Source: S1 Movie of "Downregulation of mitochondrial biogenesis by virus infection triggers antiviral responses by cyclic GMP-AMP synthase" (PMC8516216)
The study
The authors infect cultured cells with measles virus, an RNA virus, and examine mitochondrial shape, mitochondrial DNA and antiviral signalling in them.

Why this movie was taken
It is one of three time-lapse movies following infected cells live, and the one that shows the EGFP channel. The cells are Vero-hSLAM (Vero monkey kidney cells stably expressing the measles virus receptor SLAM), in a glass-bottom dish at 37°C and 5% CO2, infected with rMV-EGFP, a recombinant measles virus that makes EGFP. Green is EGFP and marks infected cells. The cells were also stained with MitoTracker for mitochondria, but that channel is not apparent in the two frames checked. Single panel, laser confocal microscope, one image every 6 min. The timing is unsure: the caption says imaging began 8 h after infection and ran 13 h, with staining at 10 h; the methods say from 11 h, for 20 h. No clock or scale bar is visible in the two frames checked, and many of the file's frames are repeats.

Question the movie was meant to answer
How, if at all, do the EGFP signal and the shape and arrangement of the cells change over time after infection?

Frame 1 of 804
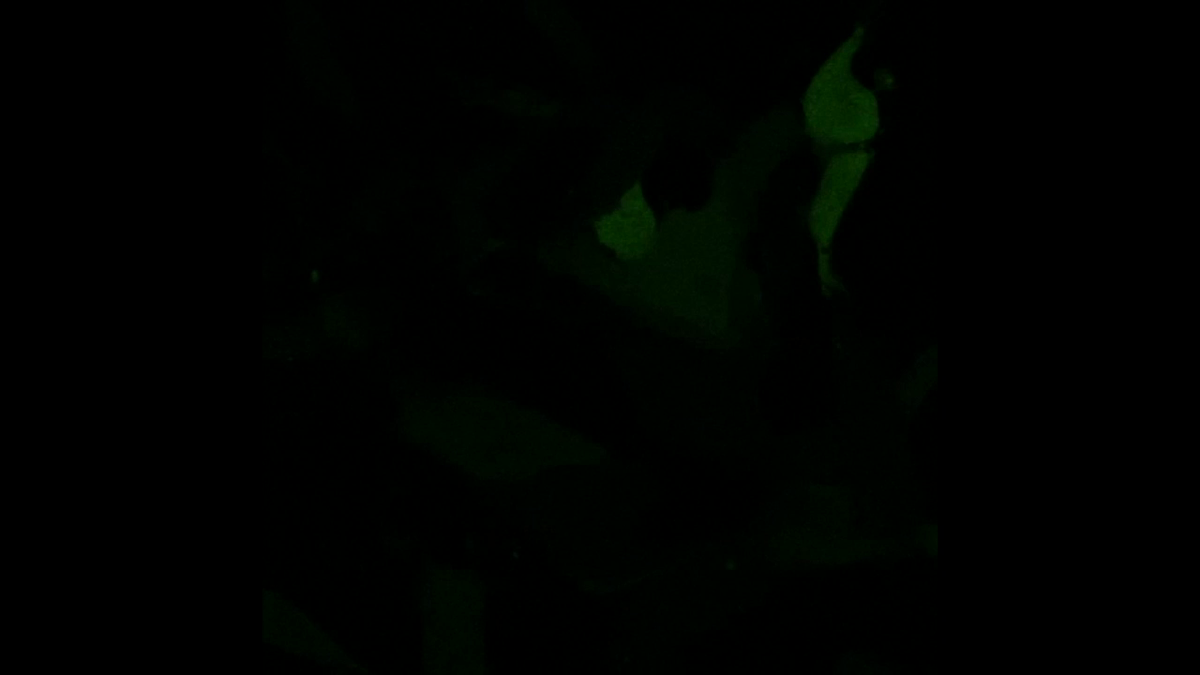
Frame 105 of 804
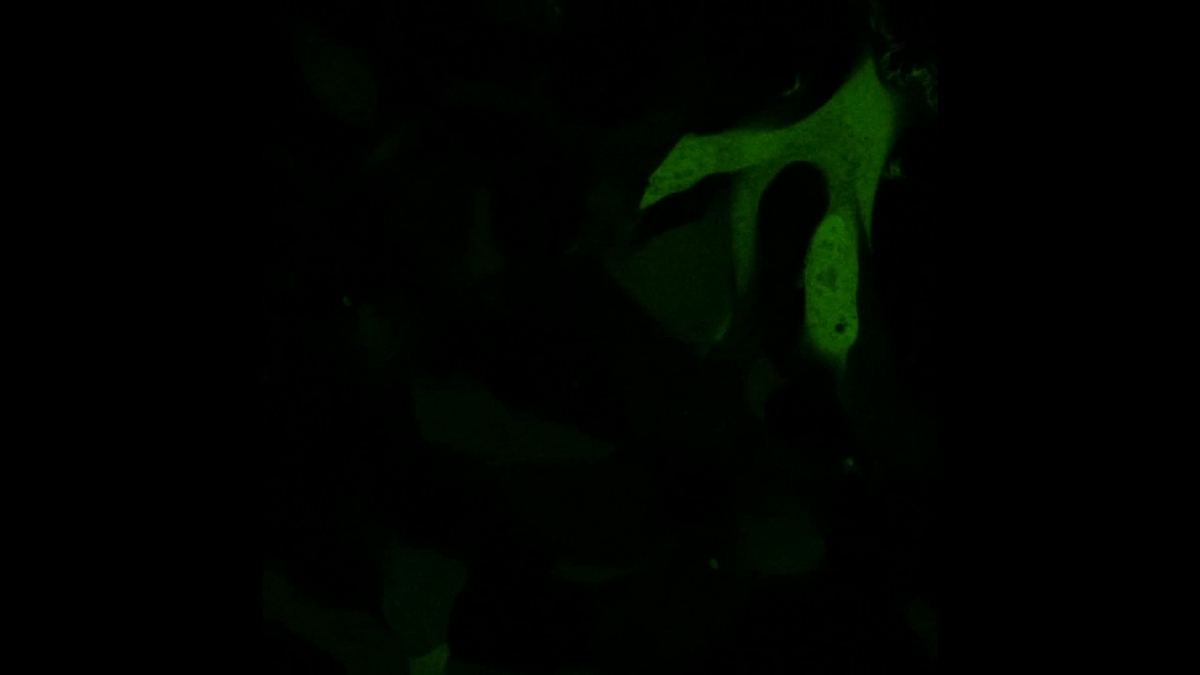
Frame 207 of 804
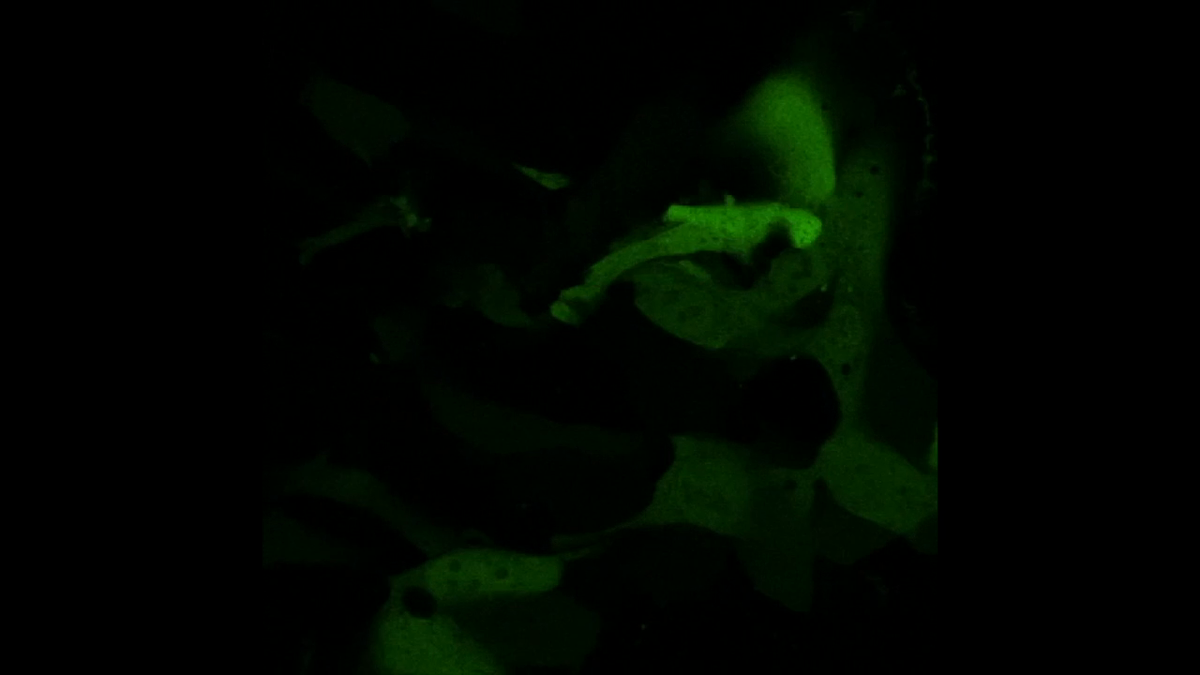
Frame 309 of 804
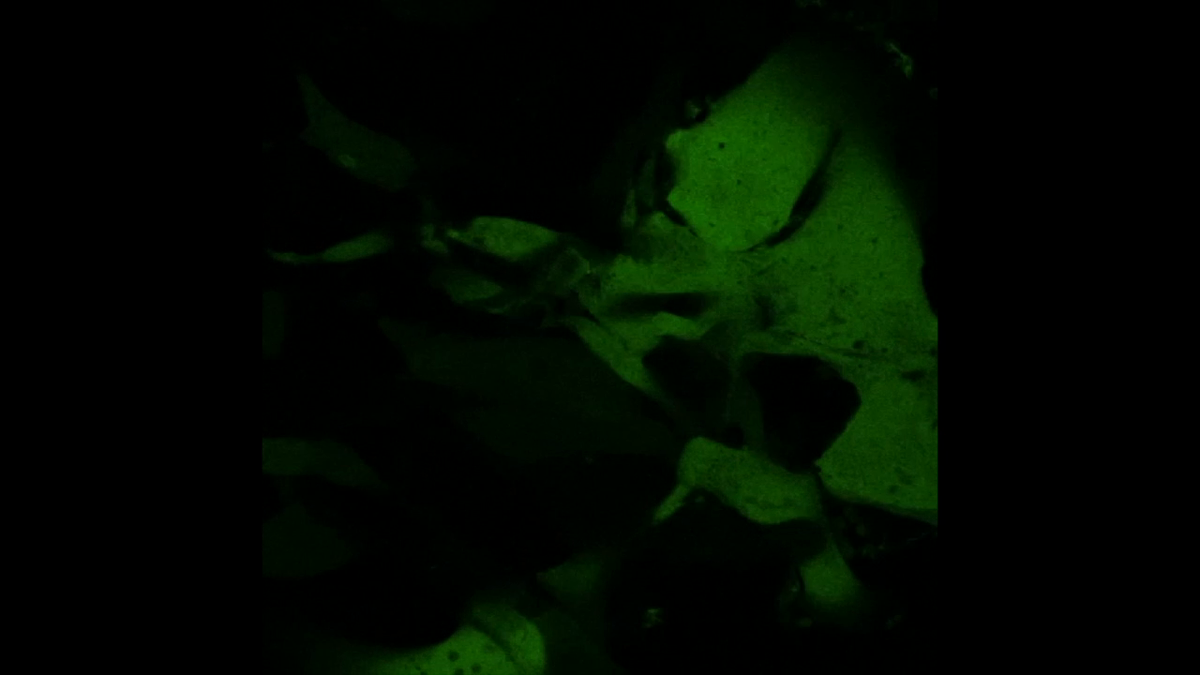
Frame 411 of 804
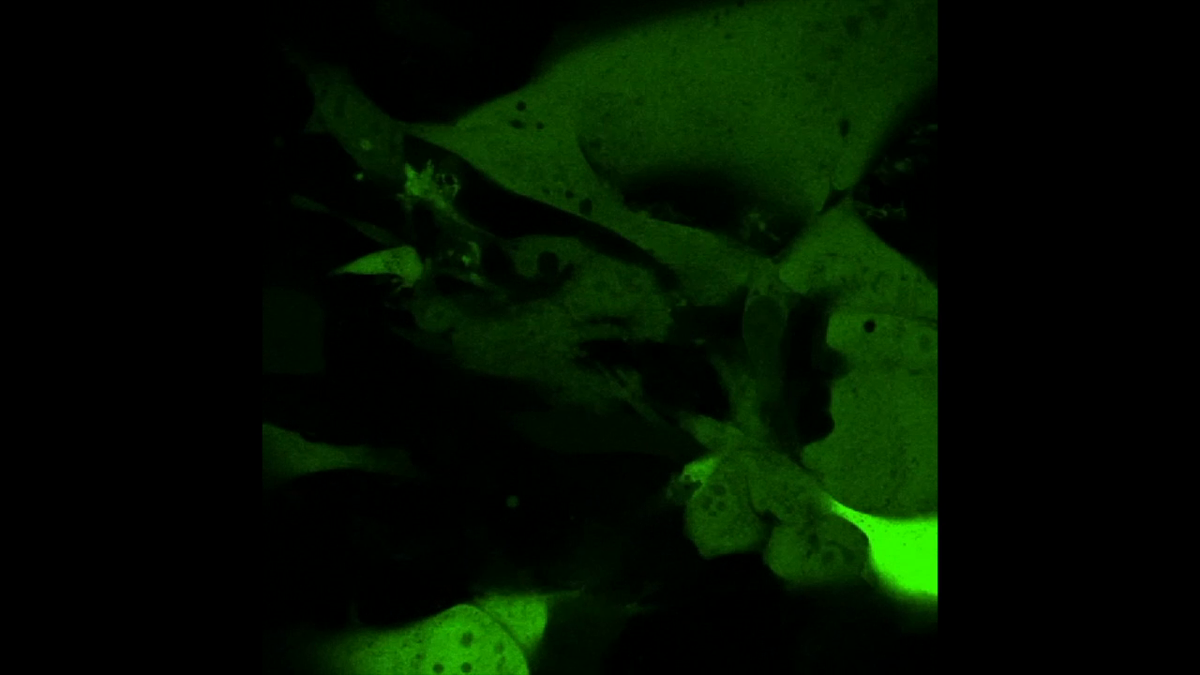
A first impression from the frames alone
A faintly fluorescent cell appears to hold a flat, low signal and refuse fusion for the whole 13 h. Seen: at frame 1 an elongated cell is slightly above background. A faint cell in the same place is present in most sampled frames (206, 275, 343, 411, 507, 555), and from 618 to 801 a similarly dim smooth cell sits against near-saturated syncytium. Its signal hardly rises while a cell just above it brightens from about frame 321. Established: productive measles expression normally rises and produces H and F that drive fusion. Inference: this may be one cell with stalled or defective infection, or an uninfected autofluorescent cell with low surface SLAM. If infected, it would be a long-lived non-productive cell inside a fusing culture. Identity across sampled frames is likely but not proven, and late haze from the syncytium could add to its signal.

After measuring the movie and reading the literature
One faint cell stays unfused beside giant cells
One faintly green cell can be followed through the whole measles film, steady for about nine hours and never absorbed by the giant cells around it, but most faint cells present at the start were absorbed or lost, and without an uninfected control the faint glow may be ordinary cell background rather than a stalled infection.

The tests that would settle this finding cannot be run: there is no mock-infected green recording, viral stain or SLAM stain. What can be settled is persistence and brightness.

Movies S2 and S3 show the same field with mitochondria, so cell A can be outlined where EGFP alone is ambiguous. It is one cell, with mitochondria, from first image to last, ending as a small dim oval wedged among syncytia. After frame 291 this rests on visual tracking. The large lens nearby is a second cell, B, whose history has one uncertain stretch; the first reader may have joined the two.

A drifts only from about 8 to 11 grey levels over 9.2 hours. The same measurement catches real rises: isolated cell T goes from 3 to 24, and the neighbour above A from 6 to 25. But A is not flat for 13 hours. From frame 561 to 603 it climbs from 11 to 20, and later averages about 24. The empty gap beside it stays at 2-3 during the climb, so sideways glare does not explain the first step; after about frame 621 glare may contribute.

B lies against bright cytoplasm for about 10 hours in most clean frames; A's contact is measurable only for the last 3.7 hours. Staying unfused is not typical of faint cells. Of six faint patches at the start, only A is followed unfused to the end; three join bright cytoplasm, one is not followed to the end and one is unresolved. Nor is it confined to them, because dark cells also remain at the end.

The glow fills nucleus and cytoplasm alike and does not follow mitochondria, which suggests a soluble molecule such as EGFP and counts against ordinary flavin glow. Yet several unrelated cells share nearly one level before contact, and the stated multiplicity is only 0.01. I infer a baseline glow in uninfected cells at about 55%. Stalled infection (22%) and a small gift of EGFP from a neighbour (18%) stay open.

The paper uses these movies for mitochondrial shape, shows uninfected neighbours beside syncytia and omitted syncytium kinetics. The nearest work I opened, PMC13729160, describes cytoplasmic sharing during measles spread in airway cells, not a cell like A. What is left as new is a description of one cell.

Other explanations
1. Infected cell with stalled or very weak expression, about 22%. For: soluble-looking signal, flat 9.2 h while T and M rise, late rise inside A's outline. Against: level shared by unrelated cells; no viral marker.
2. A little EGFP acquired from a neighbour and retained, about 18%. For: soluble pattern; the step 11 to 16-20 begins as the bright strand widens against A at 561-573. Against: early transfer not seen; A is away from bright cells at frame 3.
3. Artefact only for the early signal, under 5%. Against: sharp plateau of 11 beside 2; dark cell D stays 0-2; weak mitochondrial correlation. After about frame 621, haze may make much of the signal.
4. Cells replacing one another: under 5% for A; about 15% for B at 303-423.
5. Low surface SLAM as the cause of non-fusion: cannot be tested here and is compatible with readings 1 and 2 and the best reading.

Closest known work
PMC8516216 (source, opened in passages): same culture, uninfected cells beside syncytia; does not follow faint cells.
PMC13729160 (opened in passages; nearest): measles H and F drive cytoplasmic sharing through pores in airway epithelium, and it states that pore expansion is unimpeded in permissive immortalised cells. Same: live measles spread between touching cells. Differs: other cells and receptor; no long-unfused faint cell.
PMC5630589 (opened in passages): in Sendai virus and RSV cultures, cells rich in defective genomes survive longer. Same: minority survivors. Differs: RNA FISH, other viruses, no test of fusion; relevant only if A is infected.
PMC6723339 (abstract only): overexpressed tetherin lowers measles cell-cell fusion.
Left as new: only the per-cell description of A (1 cell, plus B probably) in this recording. Searches 22-26, 28-30, 36 found no such report.

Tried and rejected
Identity swap for A: not supported by MitoTracker-guided tracking. Gain change at 500-560: dark cells stay 0-2. MitoTracker bleed-through: r = 0.13. Lateral haze for A's first step: adjacent gap stays 2-3; not excluded after about 621. Refusal of fusion as a trait of faint cells: rejected, 3 of 6 initial faint patches join bright cytoplasm, and dark cells also stay unfused. Automatic contact distances for A before 579 and component tracking after mask merges were discarded.

